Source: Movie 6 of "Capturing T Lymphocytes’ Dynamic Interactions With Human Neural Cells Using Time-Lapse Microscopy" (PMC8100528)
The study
The authors co-culture activated human CD8 T cells with primary human fetal astrocytes or neurons, film them by spinning disk confocal microscopy, and track individual T cells to describe how they move and interact with neural cells.

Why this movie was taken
It is one of a set covering untreated and IL-1β-treated neural cells. Here neurons were given IL-1β (20 ng/mL, 24 h) to mimic inflammation; the file number and legend say so, but no label in the frames separates it from the untreated-neuron movie. CD8 T cells, activated for 5 days with anti-CD3/anti-CD28, are green (CFSE). Neurons are magenta (Taxol Janelia Fluor 646, which fluoresces when bound to microtubules). The dye also enters T cells; white is a computed channel where it overlaps CFSE (T cell polymerized microtubules). Single 3D view from 21 z-slices, one image per min for 2 h, clock at lower right. Gridlines 20 µm. Imaging began 10 to 15 min after T cells were added.

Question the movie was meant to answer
How do activated CD8 T cells move, change shape and contact neurons exposed to IL-1β over 2 h?

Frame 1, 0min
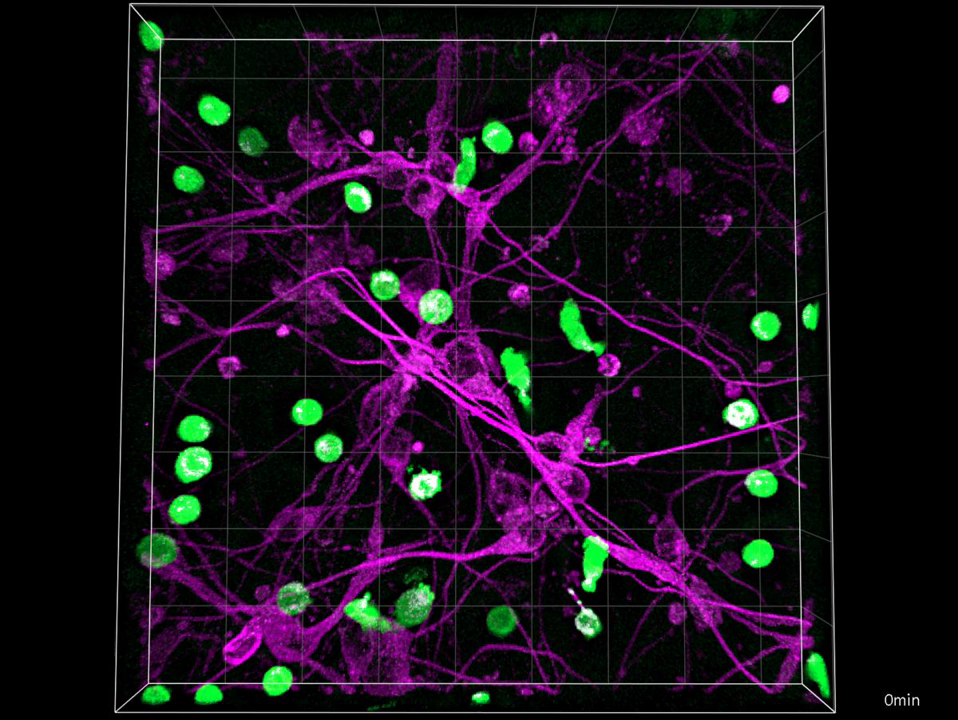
Activated human CD8 T cells have just been placed on a living network of human fetal neurons, and the two populations are starting to meet. The neurons form clustered cell bodies joined by neurites, and Taxol dye is brightest where microtubules are densely bundled in thick fascicles running between the clusters. These tracks are the surface the T cells can crawl on, probe or ignore. An activated T cell normally migrates by pushing actin forward at a leading edge and contracting myosin at the rear, where a uropod trails with the microtubule-organizing centre; firm adhesion or antigen recognition can slow or stop it. IL-1β can raise chemokines and adhesion molecules in neural cultures, so the film asks how T cells move, change shape and make contact in that setting.

At 10 to 15 min after addition, most T cells are still round, about 8 µm across, and many sit away from thick neurites, so they may not have adhered or polarized yet. A minority are already elongated to roughly 15 µm, several beside somata or fascicles, a shape that suggests crawling, though one frame cannot show motion. Polymerized microtubules show strongly in some round cells and little in most elongated ones. One T cell carries a thin, beaded, microtubule-containing extension, possibly a trailing tether.

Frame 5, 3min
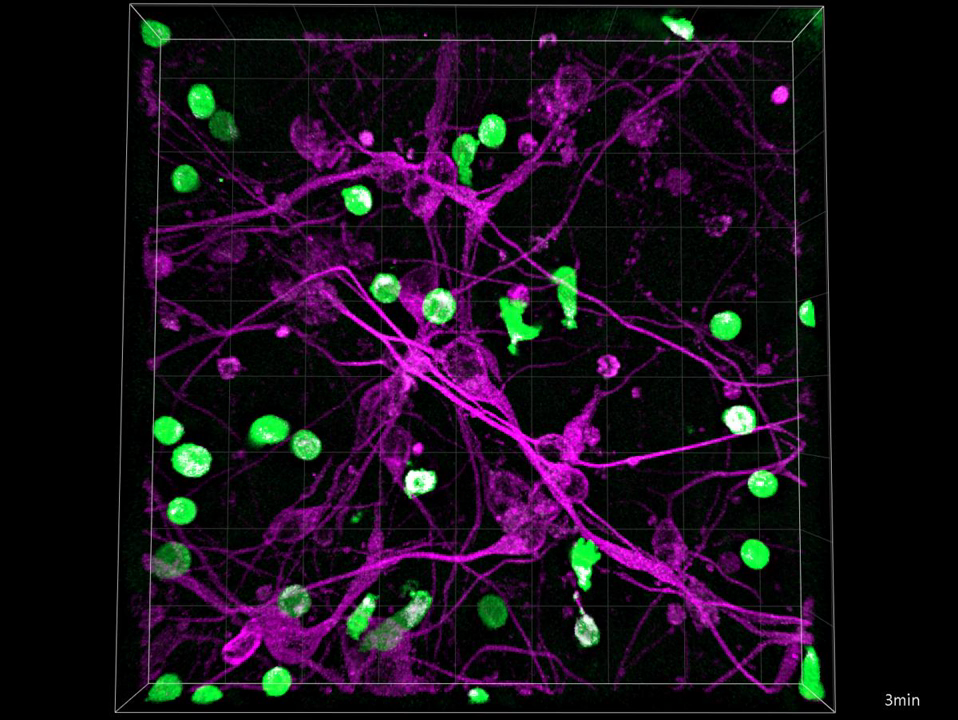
The elongated T cells are now confirmed as crawlers. The two in the centre both advance in the direction away from their narrow tails, one by about 9 µm and the other by about 15 µm. The broad end changes outline while the tail follows, and small patches of polymerized microtubules sit at the rear, as expected of a uropod holding the microtubule-organizing centre. One crawler reaches a small rounded, Taxol-positive body and spreads into a branched shape, probably probing it. Another, beside the thick fascicle, reshapes its front into fingers but barely advances, so contact may be holding it.

Several round T cells also shift 6 to 11 µm, mostly in one direction and without clear polarization, which suggests drift of loosely attached cells; other round cells hardly move and may be better anchored. The neuronal network stays in place. Nothing moves in the first minute, probably a repeated image, so speeds are best judged from the last two.

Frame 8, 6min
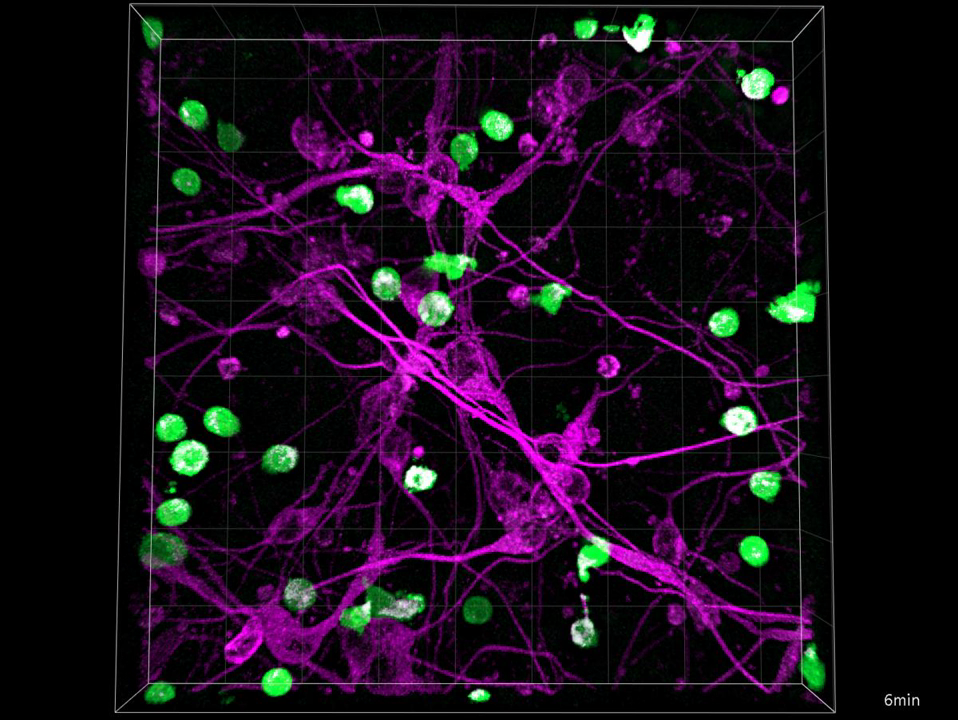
The most motile CD8 T cells are steering as they crawl. The central crawler leaves the small Taxol-positive body after a brief contact, advances, then swings its front roughly 90° and stretches across a neurite bundle, covering about 23 µm in 3 min. Its microtubule patch ends up opposite the new front, as expected if the rear is dragged around the turn. Its neighbour turns toward the same small body, then shortens and slows beside it.

A second behaviour is probing without travel. A round cell rich in polymerized microtubules pushes lobes out in successive directions while its body stays put; the lobes contain few microtubules, so actin probably drives them. The T cell at the thick fascicle stays and bends its front onto it, strengthening the idea of adhesion; white there could be overlapping neuronal dye.

Some round cells glide up to 13 µm without polarizing, still suggesting drift. The neurons show no visible response.

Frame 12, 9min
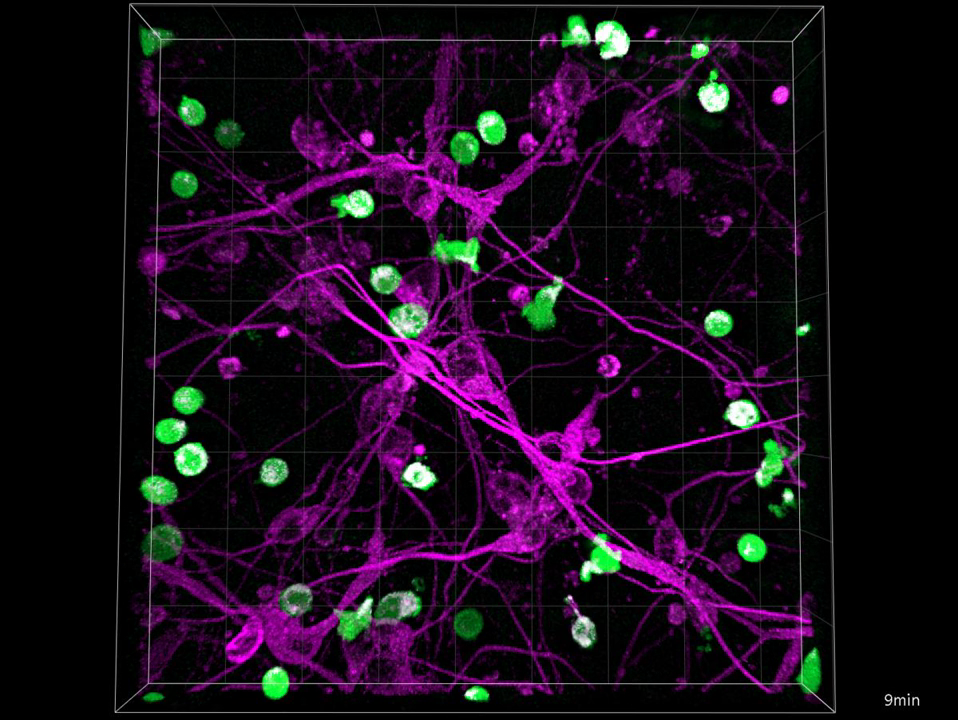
The two central crawlers have switched from travelling to holding and probing. The T cell beside the small Taxol-positive body stretches back out, but its narrow, microtubule-containing rear stays attached to a neurite while the broad front spreads and reshapes. The uropod is probably anchored there, so the protruding front deforms the cell without moving it on. Its neighbour, which covered about 23 µm in the last interval, now stays on the neurite bundle and only remodels its outline. The T cell at the fascicle also remains, cycling between spread and stretched forms.

Near the edge of the field, a round T cell appears to polarize within about a minute, elongating and then pushing out lobes, so some round cells are probably still becoming motile. The round prober withdraws its lobe and extends it again.

The beaded extension swings while its cell body stays put, which weakens the trailing-tether idea. Other round cells shift about 7 to 12 µm, where drift and crawling remain hard to separate. The neurons show no visible response.

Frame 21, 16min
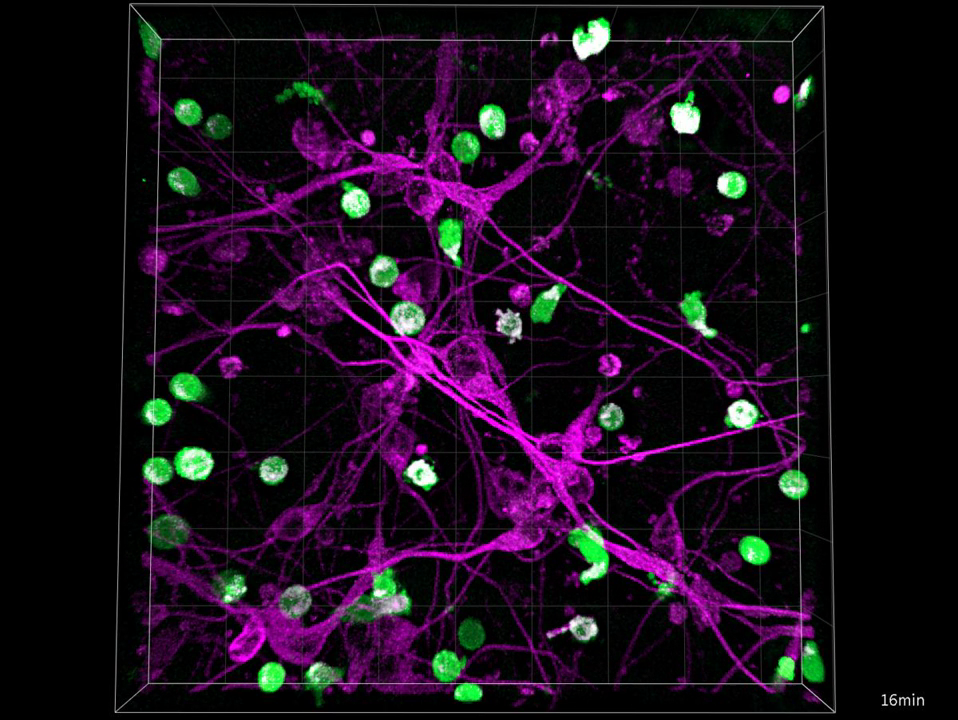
Another CD8 T cell has switched from round to polarized, the clearest such transition so far. It stays round through 11 min with microtubules scattered across the body, but by 13 min it has pushed out a front, and its polymerized microtubules then gather in a narrow tail, as expected if the microtubule-organizing centre moves into a forming uropod. It travels only about 7 µm, so polarity comes before much migration.

The anchored central T cell supports the uropod-anchor idea: its tail holds the same neurite for all 7 min while its front sweeps to the small Taxol-positive body and away again. Its neighbour and the T cell at the fascicle also reorient without leaving.

The round prober withdraws its lobe by 10 min and stays largely rounded. The beaded extension swings further around a nearly fixed cell body. A spiky, microtubule-rich, CFSE-poor cell appears at 11 min and stays put; it probably settled from above and may be stressed or dying. The neurons remain stable.

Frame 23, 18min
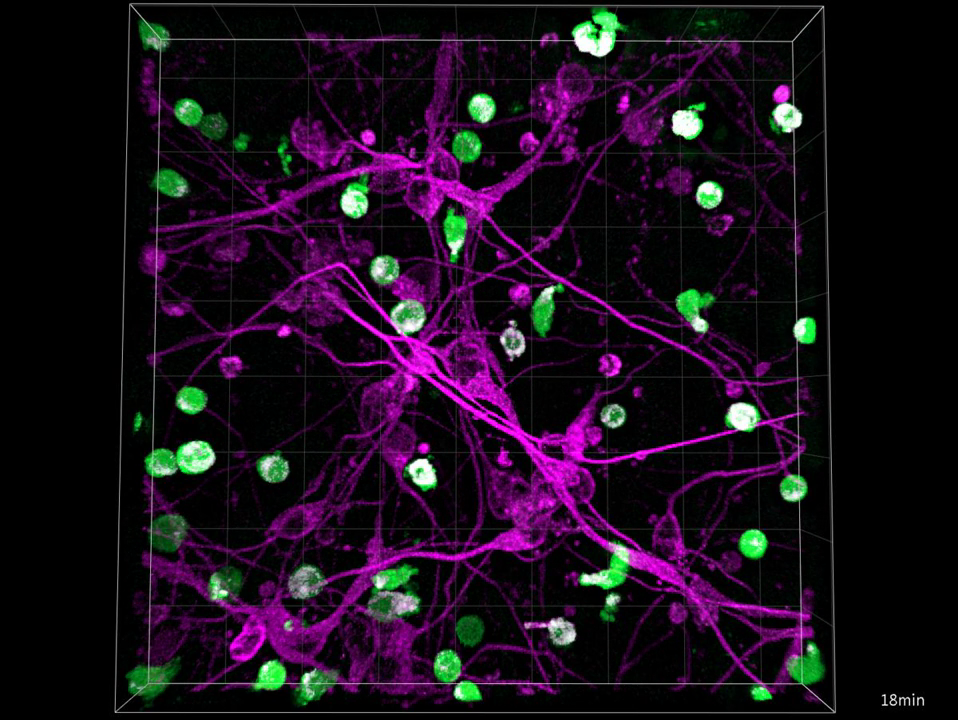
The anchored CD8 T cells are sampling contacts quickly, releasing them within about a minute. The central cell swings its broad front onto the small Taxol-positive body at 17 min and is off it by 18 min, while its microtubule-rich tail holds the neurite. This second touch without capture looks like scanning, not a stable synapse. The T cell that polarized at 13 min stretches a front about 10 µm, then shortens and splits it into two lobes above an almost fixed, microtubule-rich rear, probably as competing actin-driven fronts.

The T cell at the thick fascicle spreads across it, then draws back into a branched form still touching it. The white patch followed the fascicle during spreading, which favours overlapping neuronal dye over T cell microtubules.

The spiky cell flattens, rounds again and shifts about 5 µm, so it is not firmly fixed. The cell with the beaded extension moves about 6 µm, extension foremost, which further weakens the trailing-tether idea, though drift could move both. The neurons remain stable.

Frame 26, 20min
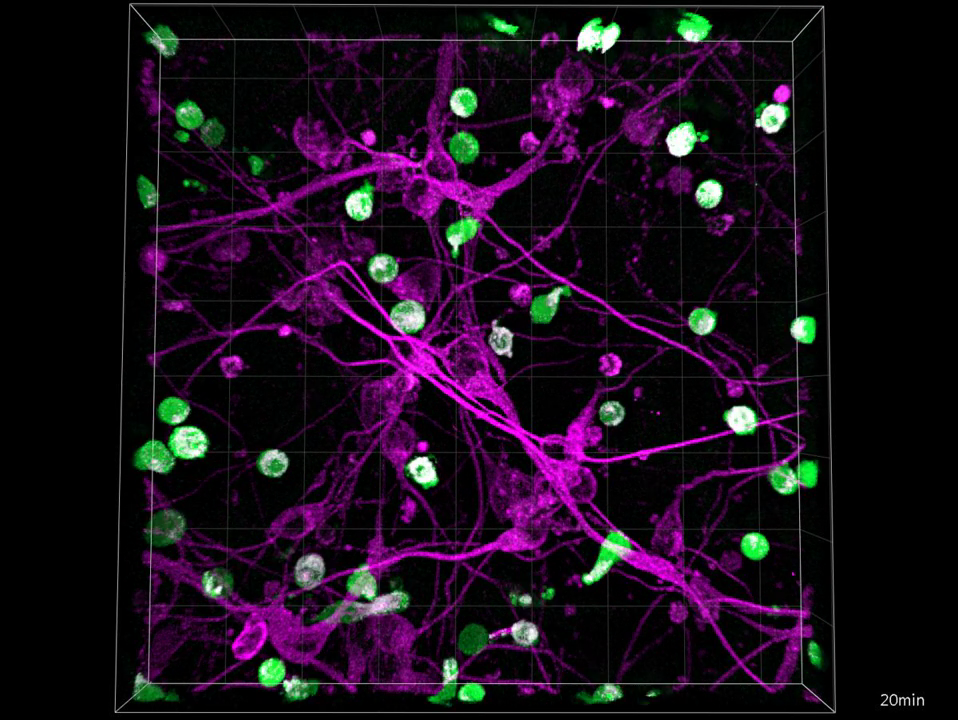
Polarity in these CD8 T cells is reversible, and two attached cells go opposite ways. The T cell that polarized at 13 min pulls in both lobes and is round by 20 min, close to where its microtubule-rich rear had been, so its polarized phase lasted only about six minutes. It has probably lost its actin-driven front, which could mean a pause or weakened adhesion. The T cell at the thick fascicle instead consolidates its branched form into one broad front on the fascicle and one narrow tail. Polymerized microtubules fill that tail away from the fascicle, so they are probably the T cell's own and mark a uropod; the stripe across its front still fits overlapping neuronal dye. The central cell shortens but keeps its tail anchored.

The cell with the beaded extension moves about 10 µm, mostly in the last minute and extension foremost, until its tip meets or overlaps a round T cell. That makes a trailing tether unlikely, but pulling and drift remain possible. The neuronal network holds its shape.

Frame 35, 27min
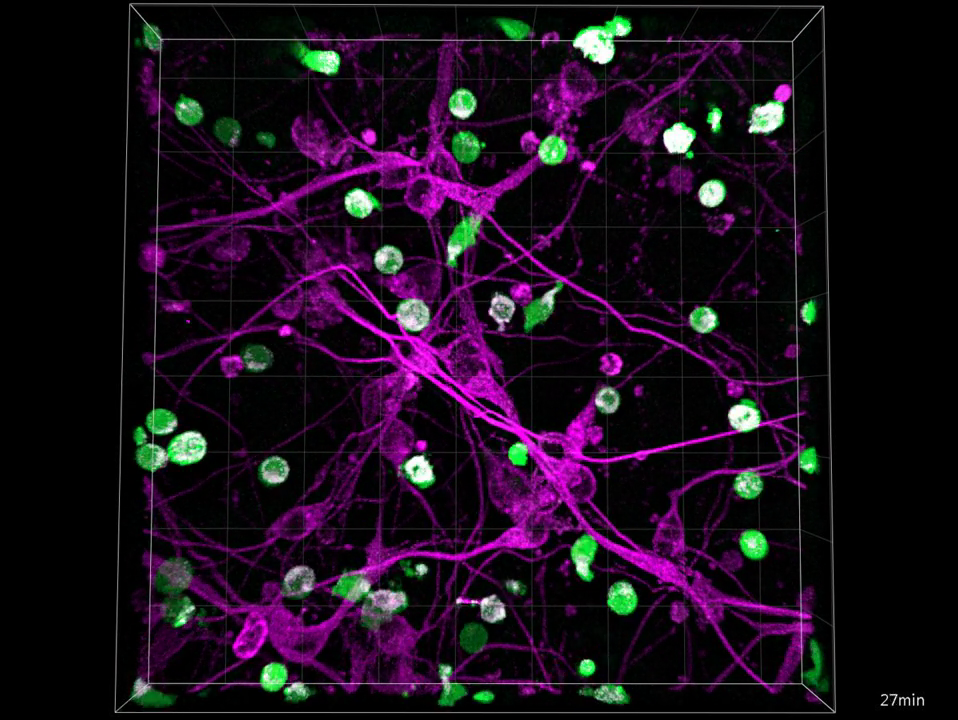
The T cell at the thick fascicle shows that CD8 T cells can stay in place by their rear while the front samples neurites. Its narrow tail barely moves, but the front narrows, pulls back by 24 min, hooks onto the fascicle again at 26 min and is almost off it by 27 min. I would therefore correct the earlier idea that fascicle adhesion holds this cell: the tail is the likelier anchor. The white stripe fades as the front leaves, supporting neuronal-dye overlap. The central cell behaves alike, retracting by 24 min and re-extending by 26 min from the same tail position, which suggests actin fronts rebuild within minutes.

Several round T cells appear in the last two minutes, two of them beside fascicles, probably settling from above, so contact is still being seeded.

The beaded-extension cell moves about 10 µm and its tip leaves the round T cell, which stays put, so there was no lasting attachment. The spiky cell shifts about 8 µm; drift could explain both. The neurons remain stable.

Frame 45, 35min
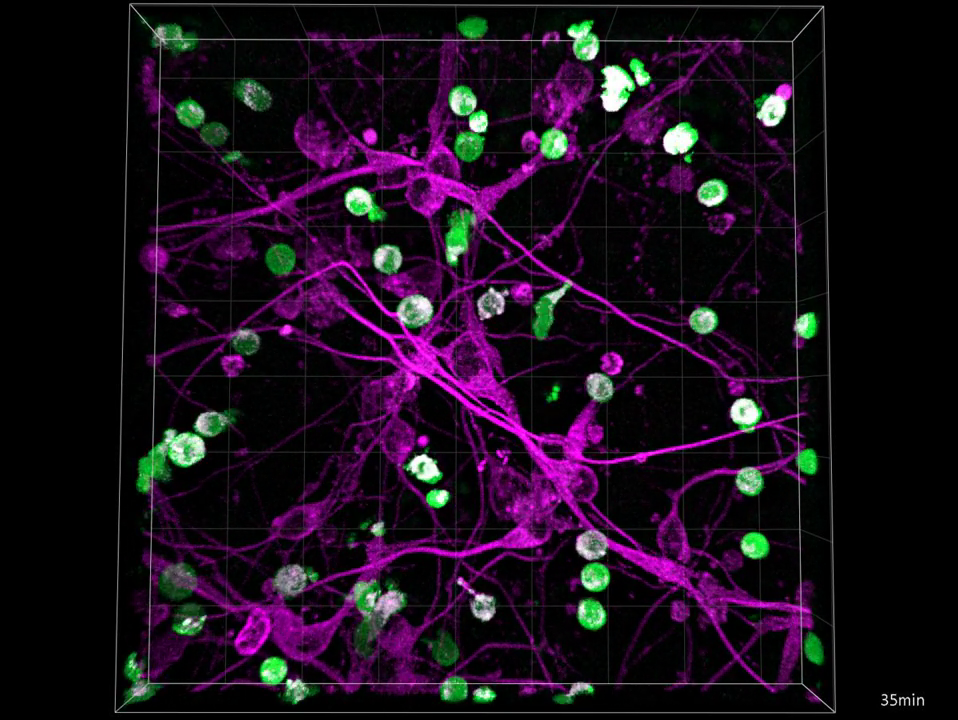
The CD8 T cells now show anchored scanning and free travel side by side, while one scanner comes to rest. The central T cell keeps its microtubule-rich tail on the same neurite while its front shrinks by 30 min, rebuilds, sweeps toward the spiky cell by 34 min, then swings away into a narrow form. The T cell on the neurite bundle compacts from 30 min, spreads, rounds again and stretches out by 35 min almost where it began. Repeated rebuilding beside a persistent attachment suggests adhesion lasts longer than any one actin front. The T cell at the thick fascicle instead rounds up by 29 min over its former tail position and stays spherical; a microtubule-rich round cell appears beside it at 31 min, probably settling.

Two smaller T cells travel. One leaves a neuronal soma after 30 min, covering about 24 µm, changing shape on the way to a lobed, microtubule-rich round T cell. Another appears at 31 min beside a round T cell and joins two others about 20 µm away by 35 min, so T cells also meet each other.

CFSE-positive fragments seem to drift freely, so flow could contribute to some of these displacements. The neuronal network remains stable.

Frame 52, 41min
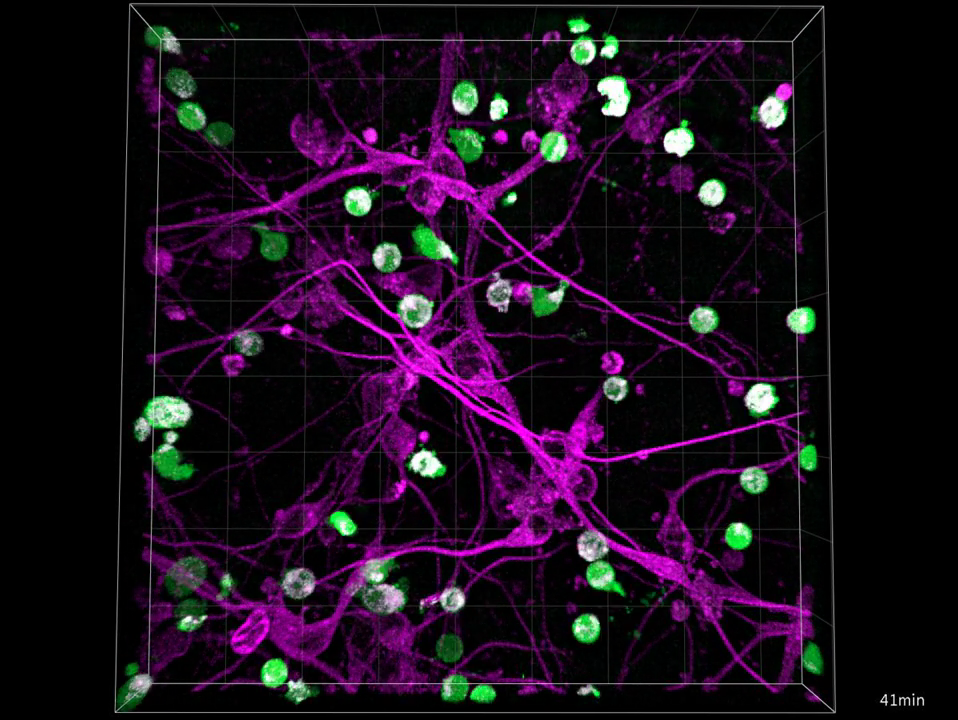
The central CD8 T cell is returning to a contact it earlier released within a minute. Its front shortens and swings back, coming within about 2 µm of the small Taxol-positive body at 38 to 39 min and touching it at 40 to 41 min while the tail holds the neurite. The spiky cell lies on the body's other side. This is too brief to call a stable synapse. The T cell on the neurite bundle swings its front around a rear that shifts only slightly, ending elongated with a narrow tail toward the neurites.

The small traveller leaves the lobed round T cell, stretches at 37 min, then rounds up, covering about 25 µm in all. Much of that path is in compact form, so drift may contribute. T cells at the edge cluster swap positions but stay together, so their mutual contacts are loose.

Two round T cells show thin protrusions by 41 min, possibly early polarization; one is the T cell at the thick fascicle, otherwise still rounded. The beaded-extension cell moves about 8 µm in the last two minutes, extension foremost again. The neurons remain stable.

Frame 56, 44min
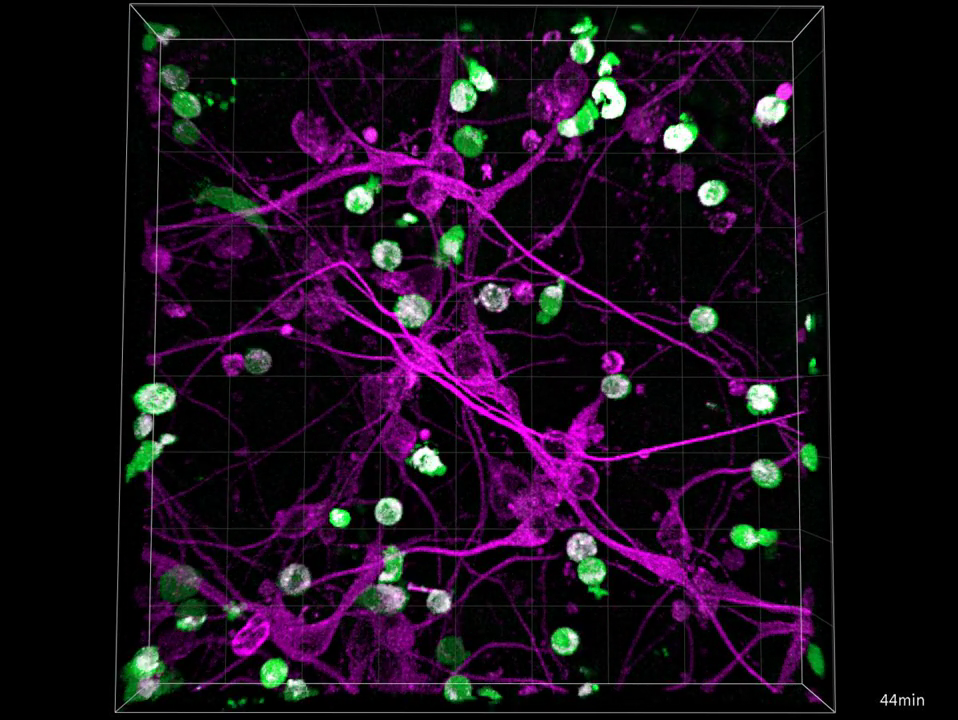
CD8 T cells are still switching from round to polarized about 45 min into the film. The round T cell near another fascicle, which showed a thin protrusion at 41 min, elongates within a minute, then moves about 16 µm and stretches to roughly 20 µm across neurites, so that protrusion was probably early polarization. The protruding T cell at the thick fascicle stays round, so not every protrusion leads on. A second round T cell, beside a neuronal soma, stays round to 42 min, sends out a lobe by 43 min and by 44 min reaches or overlaps a microtubule-rich, C-shaped T cell. Its own microtubules, a stripe at first, end up opposite the new front, again fitting a uropod.

The central T cell keeps its tail on the neurite but swings its front away from the small Taxol-positive body by 44 min. The contact therefore ended after about four minutes, which favours scanning over stable engagement. The T cell on the neurite bundle spreads, then narrows over its former tail position with its front redirected.

A microtubule-rich round T cell appears at 43 min, probably settling. The neurons remain stable.

